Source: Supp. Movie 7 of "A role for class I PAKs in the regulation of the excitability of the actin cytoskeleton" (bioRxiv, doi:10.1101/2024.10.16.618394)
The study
The authors block PAK kinase activity in cultured mouse embryonic fibroblasts (MEFs), with small-molecule inhibitors or mutant PAK constructs, and examine the actin cytoskeleton and membrane lipids.

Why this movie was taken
It belongs to a set comparing different phosphoinositide markers with actin. Live MEFs on fibronectin-coated glass express the PH domain of PLC, which reports the membrane lipid PI(4,5)P2, and LifeAct, which labels actin filaments. They are treated with G5555, an ATP-competitive PAK kinase inhibitor (10 µM). The paper is unclear whether the drug was added during the movie or beforehand; no addition is marked in the frames shown. Imaging is by TIRF microscopy, which shows the part of the cell close to the glass. Left: merge, PLC PH green and LifeAct magenta; middle: PLC PH alone; right: LifeAct alone. The printed clock runs from 0 to 78 min over 240 frames. Scale bar 10 µm.

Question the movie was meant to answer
How is the PI(4,5)P2 marker distributed relative to actin at the lower cell surface in cells treated with the PAK inhibitor, and does this change over time?

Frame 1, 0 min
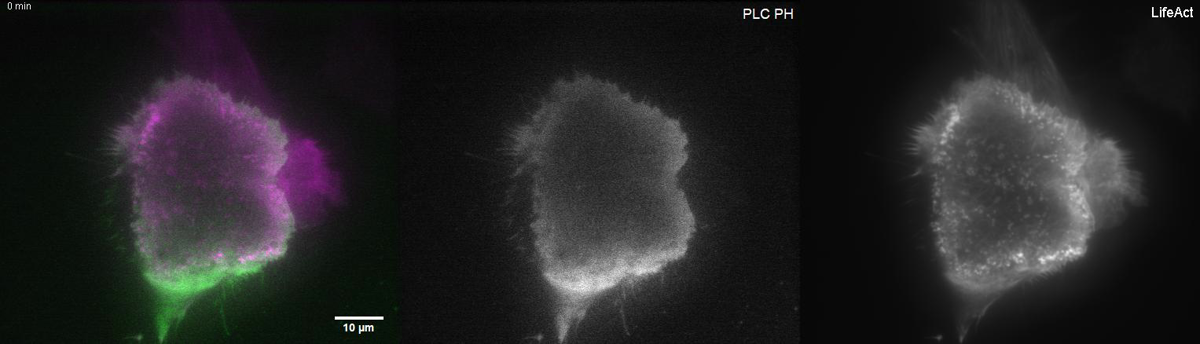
A fibroblast grips fibronectin through integrins and remodels the actin cortex behind its lower membrane. From other work, PI(4,5)P2 in that membrane helps recruit or regulate talin, N-WASP, ERM proteins and cofilin, and it is the substrate from which PI3K makes PIP3. Class I PAKs act downstream of Rac and Cdc42, partly through LIM kinase and cofilin. With PAK kinase activity inhibited by G5555, the movie asks whether the PI(4,5)P2 marker follows actin or spreads independently of it.

At the first time point the cell is well spread, with a scalloped, spiky margin. Its actin is mostly in discrete puncta, scattered under the cell body and crowded into a band just inside the edge, with no obvious thick stress fibres. Podosome-like or endocytic foci are possible, but a band of foci enclosing much of the base also resembles a ventral actin wave, an Arp2/3-rich structure seen in some fibroblasts (PMC3206032). PLC PH coats the enclosed base evenly, without matching spots, and rises toward the rim, along fine filopodia or retraction fibres, and most strongly outside the band at the end bearing a tapering tail. That could mean more PI(4,5)P2, or simply folded or closely apposed membrane. Adjacent LifeAct-rich areas with little PLC PH, one fibrous, probably belong to neighbouring cells. Since drug timing is unclear, this may not be an untreated baseline.

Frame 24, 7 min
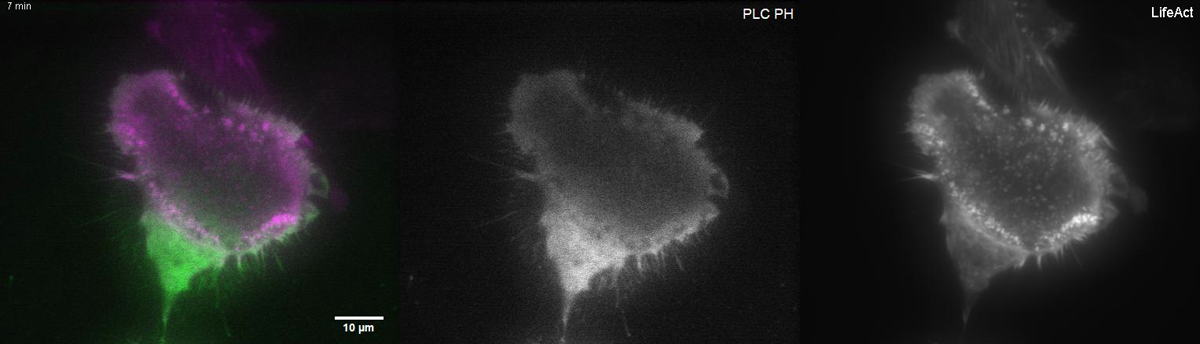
The fibroblast is reshaping on its fibronectin, advancing in some sectors and withdrawing in others, so its adhesion and protrusion machinery still works with the inhibitor listed. The notch facing the neighbour fills in within about 3 min as that neighbour's LifeAct-rich lamella shrinks away. A blunt lobe then pushes out at the end opposite the tail, while the flank beside it caves in. Fine fibres along the margin near the tail look like retraction fibres, still anchored as the edge withdraws.

The band of actin foci pulls inward from the tail side and masses along the adjacent corner, while the tail itself stays put. Base that lay under the band becomes part of a triangle outside it, and there PLC PH climbs by roughly two-thirds within 4–5 min as LifeAct falls. The membrane thus seems to switch from a foci-bearing state to a PLC PH-rich, foci-poor state as the band passes. That is how a retracting actin wave behaves in Dictyostelium, where PI(4,5)P2 is higher outside the wave than inside (PMC3199247). A second cell being uncovered could look similar, but the shared margin makes one cell more likely.

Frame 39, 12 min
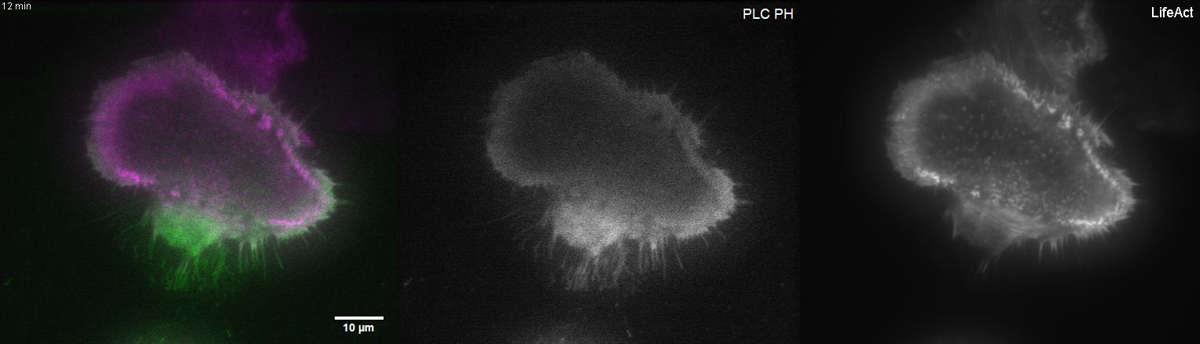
The fibroblast is now polarising: it spreads at the end opposite the tail and at one corner, while the PLC PH-rich triangle retracts. The blunt lobe broadens into a smooth lamella, where an arc of diffuse LifeAct replaces most of the coarse foci. This probably reflects a switch to a continuous, Arp2/3-driven network. The flank facing the neighbour straightens, its actin condensing into a beaded line, perhaps by actomyosin contraction.

The triangle loses its taper by about 9 min and leaves many fine fibres, probably retraction fibres still anchored to fibronectin. They carry clear PLC PH signal but little LifeAct, as expected of thin membrane tubes with little actin, so they need not be enriched in PI(4,5)P2. The actin foci separating triangle from body thin out from about 9–10 min and the boundary blurs, as expected if both are territories of one cell and the triangle is its retracting rear. Inside the zone enclosed by foci, PLC PH stays low and even, rising toward the rim without mirroring individual foci.

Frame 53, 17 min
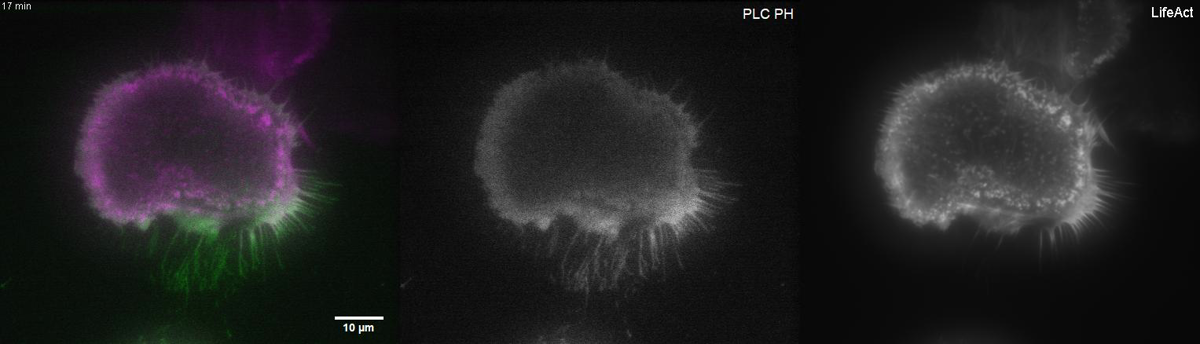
The fibroblast rounds up instead of polarising further, so my earlier reading of a stable front looks premature. Its lamella opposite the tail advances until about 14 min, then stalls and slips back slightly. By 16–17 min actin foci bead this rim again, as if the smooth network had given way to discrete assemblies once protrusion stopped. The neighbouring lobe beside the notch keeps pushing out, while the far corner pulls in and leaves a fan of fibres carrying both markers, probably a mix of retraction fibres and filopodia.

The PLC PH-rich triangle shrinks steadily to a thin, dimmer remnant against the body, its fibres still attached to the fibronectin. This favours a retracting rear of the same cell. The dimming could mean less PI(4,5)P2 or folded membrane being smoothed out. Just inside that edge, actin foci gather from about 15 min into a loose, rosette-like cluster. PLC PH shows no matching cluster, so this actin reorganisation proceeds without a visible PI(4,5)P2 patch.

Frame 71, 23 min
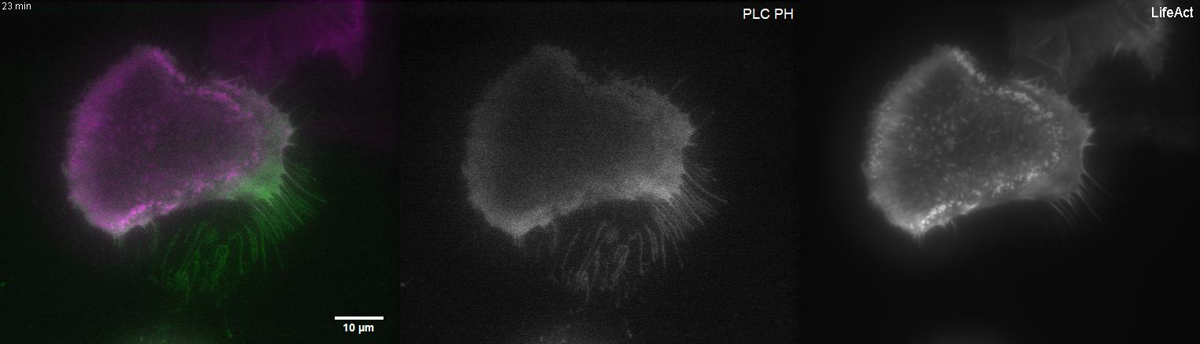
The fibroblast is polarising again along a new axis, so the rounding at 17 min was a turn between two polarities. The side beyond the notch corner becomes a broad lamella with smoother LifeAct, probably a branched Arp2/3 network. The opposite end narrows, and both flanks between become concave, suggesting contraction between anchored corners. The old rear is largely absorbed by about 20 min. Its fibres stay on the fibronectin, increasingly separated from the cell edge; they keep PLC PH signal but show almost no LifeAct, suggesting membrane shed with little actin.

The loose actin rosette disperses by about 20 min, while foci line the flanks and brighten at the corner beside the new front. At the narrow end the foci band withdraws inward while the spiky margin scarcely moves, so a new foci-free margin with diffuse LifeAct forms inside the same cell. PLC PH there rises about 1.5- to 2-fold from 17 to 23 min, most in the lower corner near the shed fibres. A second PLC PH-rich zone has thus formed at a different place from the first, again where actin foci have just left. This fits conversion of PIP3-rich to PI(4,5)P2-rich membrane behind a retracting actin wave, though PIP3 is not reported here.

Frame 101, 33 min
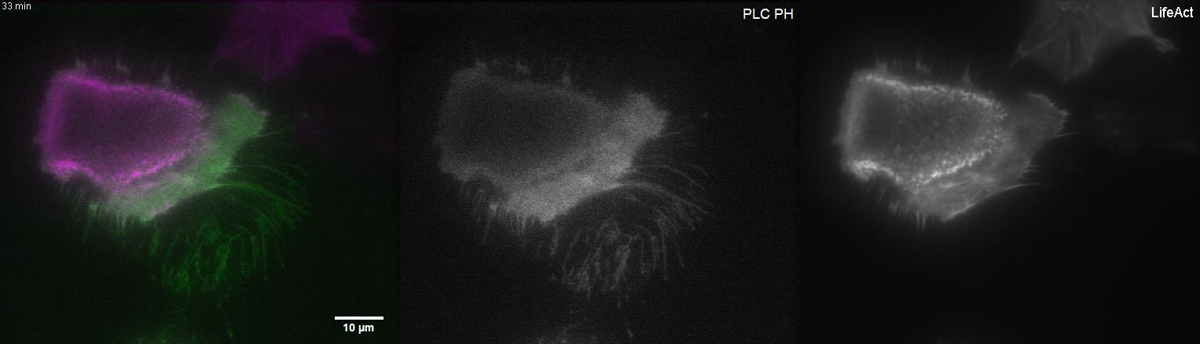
The fibroblast creeps toward its new front, only about 5–6 µm in 10 min, while the foci band withdraws about 11 µm from the narrow rear, roughly 1 µm/min, faster than the rear edge follows. The band peels away from that rear first, then from the flank facing the shed fibres by about 28–29 min, and tightens into a nearly closed outline. This looks like a ventral actin wave shrinking the territory it encloses. In other cells such waves move by actin turnover, need PI3K and Rac1, and do not need myosin II (PMC3206032), so contraction need not drag the foci inward. The front keeps a smooth LifeAct band, but its corners pull in by 31–33 min, leaving spikes, probably retraction fibres, along both flanks.

Outside the outline, a widening crescent carries the strongest PLC PH signal and diffuse LifeAct with faint fibres parallel to its edge. By 33 min it is nearly three times as bright in PLC PH as the enclosed base. At a site the band crosses, PLC PH more than doubles while LifeAct before and after is about the same, so closer membrane apposition alone is a poor explanation. PI(4,5)P2 probably recovers where the wave retracts, so one cell holds two membrane territories, low inside and high outside.

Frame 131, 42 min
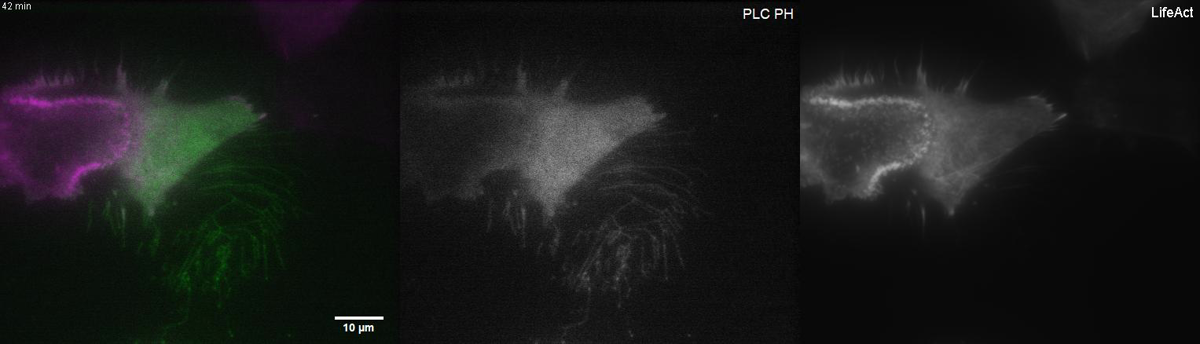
The foci-outlined territory keeps shrinking from behind: its trailing arc of actin foci sweeps inward at 1.5–2 µm/min, about 15 µm in all, while the far tip of the cell moves only about 4 µm. The shed fibres stay put, so the movement is real. The front advances meanwhile, forming a ruffling lobe at one corner by about 36 min and leaving the field at about 39–41 min. Both flanks become concave, and foci on the lower flank condense into a thick band, as if tension builds between adhesions, probably through myosin II.

The base that the arc clears becomes part of a PLC PH-rich triangle that lengthens between the arc and the anchored tip. Its lower corner withdraws leaving fibres, and a notch opens in the cell margin between that corner and the foci-bearing territory. Their membranes remain continuous beyond the notch. A wave travelling within one cell explains why the high-PLC PH zone grows exactly as the foci leave, so the contrast is unlikely to come from two cells with different expression. PLC PH is several-fold lower inside the arc than outside at 42 min. It steps up gradually across the foci rather than peaking on them, as expected if the wave is a border between membrane states rather than a site of PI(4,5)P2 accumulation.

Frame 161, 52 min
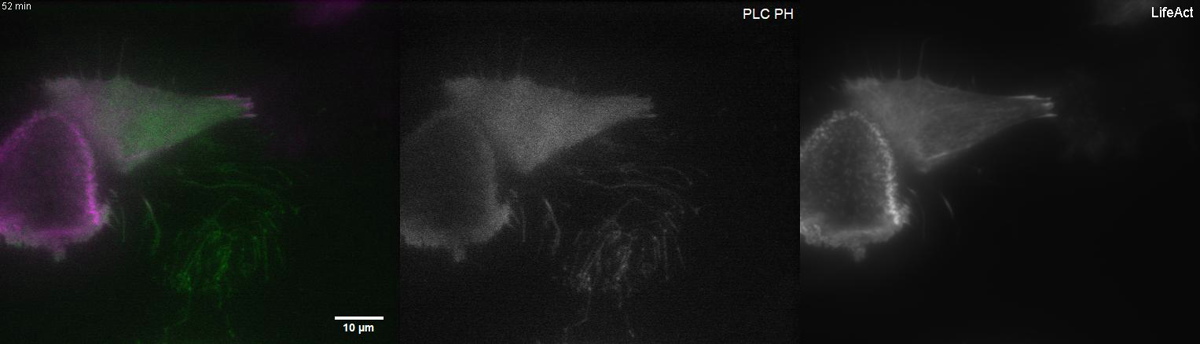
The foci-bearing territory turns and rounds up, and a cleft forms between it and the PLC PH-rich sheet. The cleft deepens from about 46 min from the notch, but it is a partial seam: toward the opposite flank both markers stay above the glass background. The sheet also extends around the foci arc there as a spiky crescent, sharing one margin with the rest. The two territories therefore probably still belong to one cell, although TIRF cannot exclude two tightly abutting cells.

The foci arc withdraws from that spiky flank, leaving the crescent outside it. On the opposite side the territory spreads about 10 µm toward the shed fibres, refilling a notch in that edge by 49 min. Protrusion, probably Arp2/3-driven, thus stays with the wave as it changes direction. PLC PH stays low inside and forms a faint rim along or just outside the foci, brighter at the new edge, perhaps in ruffled membrane; it shows no matching spots.

The PLC PH-rich sheet fills the strip the arc has cleared, pulls in its lower corner and elongates. LifeAct streaks brighten at its tip and a thin bundle lines its lower edge, suggesting contractile actin anchored at adhesions. This division resembles Dictyostelium, where myosin II and actin-bundling proteins occupy the area outside the wave (PMC3199247).

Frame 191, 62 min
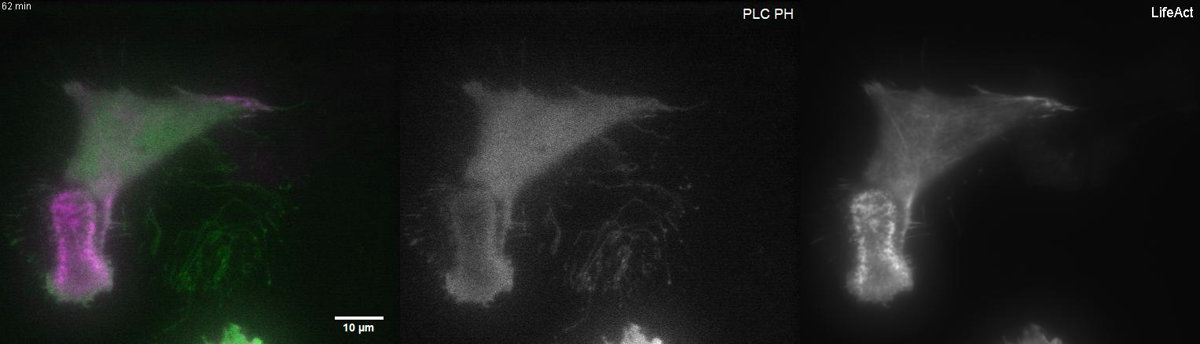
The foci-bearing territory collapses from behind while its front keeps moving. Its far flank pulls in from about 54–56 min and its trailing arc withdraws about 15 µm, while a ruffling front advances about 10 µm. From 57 min the flanks converge into a waist only about 10 µm across, leaving spikes and faint PLC PH fibres on the vacated glass. Myosin II contraction may narrow the cell, while retraction of the actin wave moves the arc. The foci bands come together and spots now fill the interior, by crowding, new assembly or both. As this happens the PLC PH contrast fades, from about 4-fold lower inside at 52 min to about 1.5-fold at 62 min, and the ruffled front is brightest within this territory, perhaps from folded membrane.

The PLC PH-rich sheet extends behind the retreating arc and closes the cleft. The foci pull back from a row of edge spikes on the cleft-side flank at 57–59 min, and from about 60 min a LifeAct bundle runs along that same row and joins the sheet. The flank of the foci territory thus becomes the margin of the outer territory, strong evidence that both are parts of one cell. Another cell appears at the field's lower edge from about 58 min with strong PLC PH and weak LifeAct, so marker balance does vary between cells.

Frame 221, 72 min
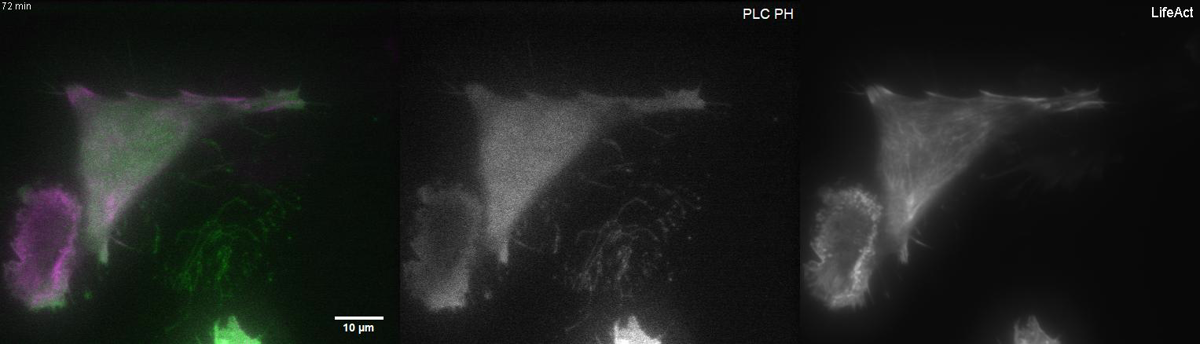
The actin wave reverses: after shrinking to its smallest area it spreads back into membrane it had just left. The foci outline keeps withdrawing until about 66 min, when it encloses only the rounded end of the cell and a PLC PH-rich strip has filled the space behind it. From about 67 min scattered spots reappear along that strip, and by 69–70 min they form a rounded lobe about 10 µm farther back. The open flank pushes out about 8–10 µm, probably by Arp2/3-driven protrusion, and by 72 min the territory is a broad oval with foci mostly at its rim and a dimmer interior.

PLC PH follows this reversal. On the strip it rises as the foci withdraw, peaks at 65–66 min and falls by about a quarter by 69 min as they return. PI(4,5)P2 thus appears to recover behind the retreating wave and drop again under the advancing one, which argues strongly for one cell with two interconvertible membrane states. By 72 min PLC PH is low inside the oval, with a faint rim along the foci.

The strip narrows to a pointed tail, and a cleft opens between tail and lobe from about 69 min. Higher up both markers stay above background, so the parts are not clearly separate. The outer territory draws into concave flanks and a thin arm, whose tip fans out by 70 min. LifeAct bundles sharpen along the arm and toward the tail, probably contractile actomyosin between adhesions.

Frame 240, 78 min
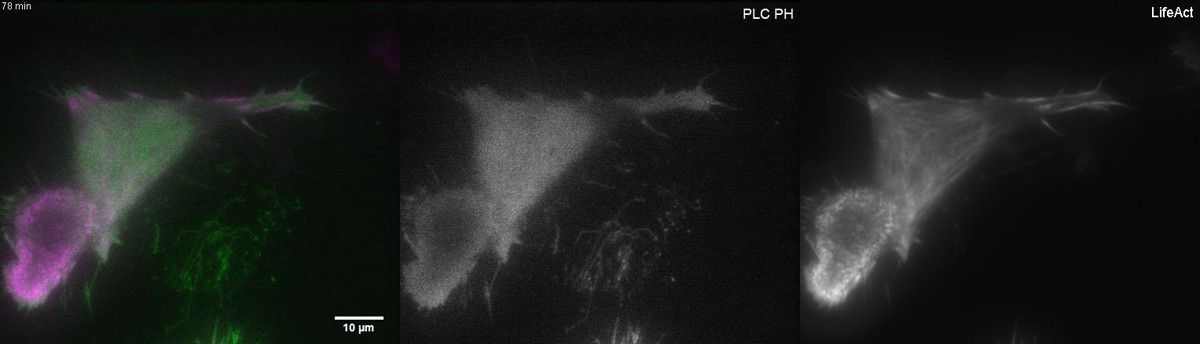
The foci-bearing lobe swings back against the PLC PH-rich territory and narrows the cleft between them. Its head widens, reaching the field edge by 74 min, then presses against or slightly overlaps the tail by about 77 min. The far flank then pulls in by at least 3 µm, leaving spikes, probably retraction fibres. LifeAct foci brighten and crowd into the opposite lobe, whose ruffled, PLC PH-rich rim fades as protrusion there apparently stops. Each territory keeps its own marker balance, with PLC PH still two- to threefold lower inside the foci outline, as expected if the wave maintains the border rather than the cleft.

The tail frays into spikes, while finer LifeAct bundles appear across the sheet and converge on the tail and arm, probably contractile actomyosin. The cell at the field's lower edge retracts, leaving PLC PH-bright fibres.

To the end, PLC PH does not form spots on the foci; instead it is low in the base they enclose and high beyond them. The PI(4,5)P2 marker therefore marks territories set out by the actin wave, though without an untreated control in this movie the pattern cannot be credited to PAK inhibition.

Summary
Fibroblasts move by coupling actin assembly, adhesion to fibronectin and contraction; PI(4,5)P2 helps regulate several of the proteins involved. Here the base of one fibroblast is probably divided by a ring of actin foci that behaves as a ventral actin wave: PLC PH is low inside it and high outside. The cell polarises by 12 min, rounds by 17 min, then polarises along a new axis by 23 min. The ring peels off the new rear from about 20 min and sweeps inward at 1.5–2 µm/min from 33 to 42 min, while a PLC PH-rich sheet with diffuse LifeAct grows behind it. A cleft deepens between the two territories from about 46 min without clearly severing them, and closes by about 60 min. The ring shrinks to its smallest area at about 66 min, then reverses and spreads back by 69–70 min. A second cleft opens from about 69 min and narrows again by 77 min. The outer territory meanwhile draws out an arm and tail and gains LifeAct bundles. Arp2/3-driven protrusion and myosin II contraction probably contribute, but neither was measured.

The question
The movie answers much of it. PLC PH does not form spots on actin foci; it is low in the base the ring encloses and higher outside, about 3-fold at 33 min and several-fold at 42 min. The pattern moves with the wave: at fixed sites PLC PH rises as the ring withdraws (0–5, 17–23 and 23–33 min) and falls when it returns (66–69 min). In Dictyostelium, PI(4,5)P2 is likewise lower and PIP3 higher inside actin waves (PMC3199247), and in a companion movie the PIP3 marker BTK PH is high inside the foci band. Conversion of PI(4,5)P2 to PIP3 inside the ring is therefore plausible, though not measured in this cell. Two closely abutting cells are not formally excluded, but continuous margins and the reversal make one cell much more likely. Membrane height and folding may add to rim signal, and PLC PH also binds soluble IP3. Without an untreated control or known drug timing, this movie alone cannot credit the pattern to PAK inhibition.

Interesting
First, fibres shed by about 17–23 min keep PLC PH signal to 78 min with almost no LifeAct, looking more tangled and beaded by the end. They could be retraction fibres, perhaps migrasome-like; PI(4,5)P2 is made at sites of migrasome formation (PMC10397319). Persistence is clear, identity uncertain. A general membrane dye, a PI(4,5)P2-binding mutant of PLC PH and tetraspanin-4 would test this.

Second, two actin states appear to coexist in one cell and interconvert: foci around a low-PLC PH base, bundles in the high-PLC PH sheet (52 and 66–72 min). The wave may be the border where PI3K products and Rac activity give way to PI(4,5)P2 and myosin II. The association is clear, the cause unknown. Imaging PIP3 and PI(4,5)P2 markers together, then blocking PI3K or PTEN, would help.

Third, clefts open along the territory border (46–57 and 69–77 min), as if the two halves pull apart. Opposed protrusion and contraction could nearly split the cell, or the membrane may simply lift; my confidence is low. A membrane dye imaged in three dimensions, with and without blebbistatin, would distinguish these.

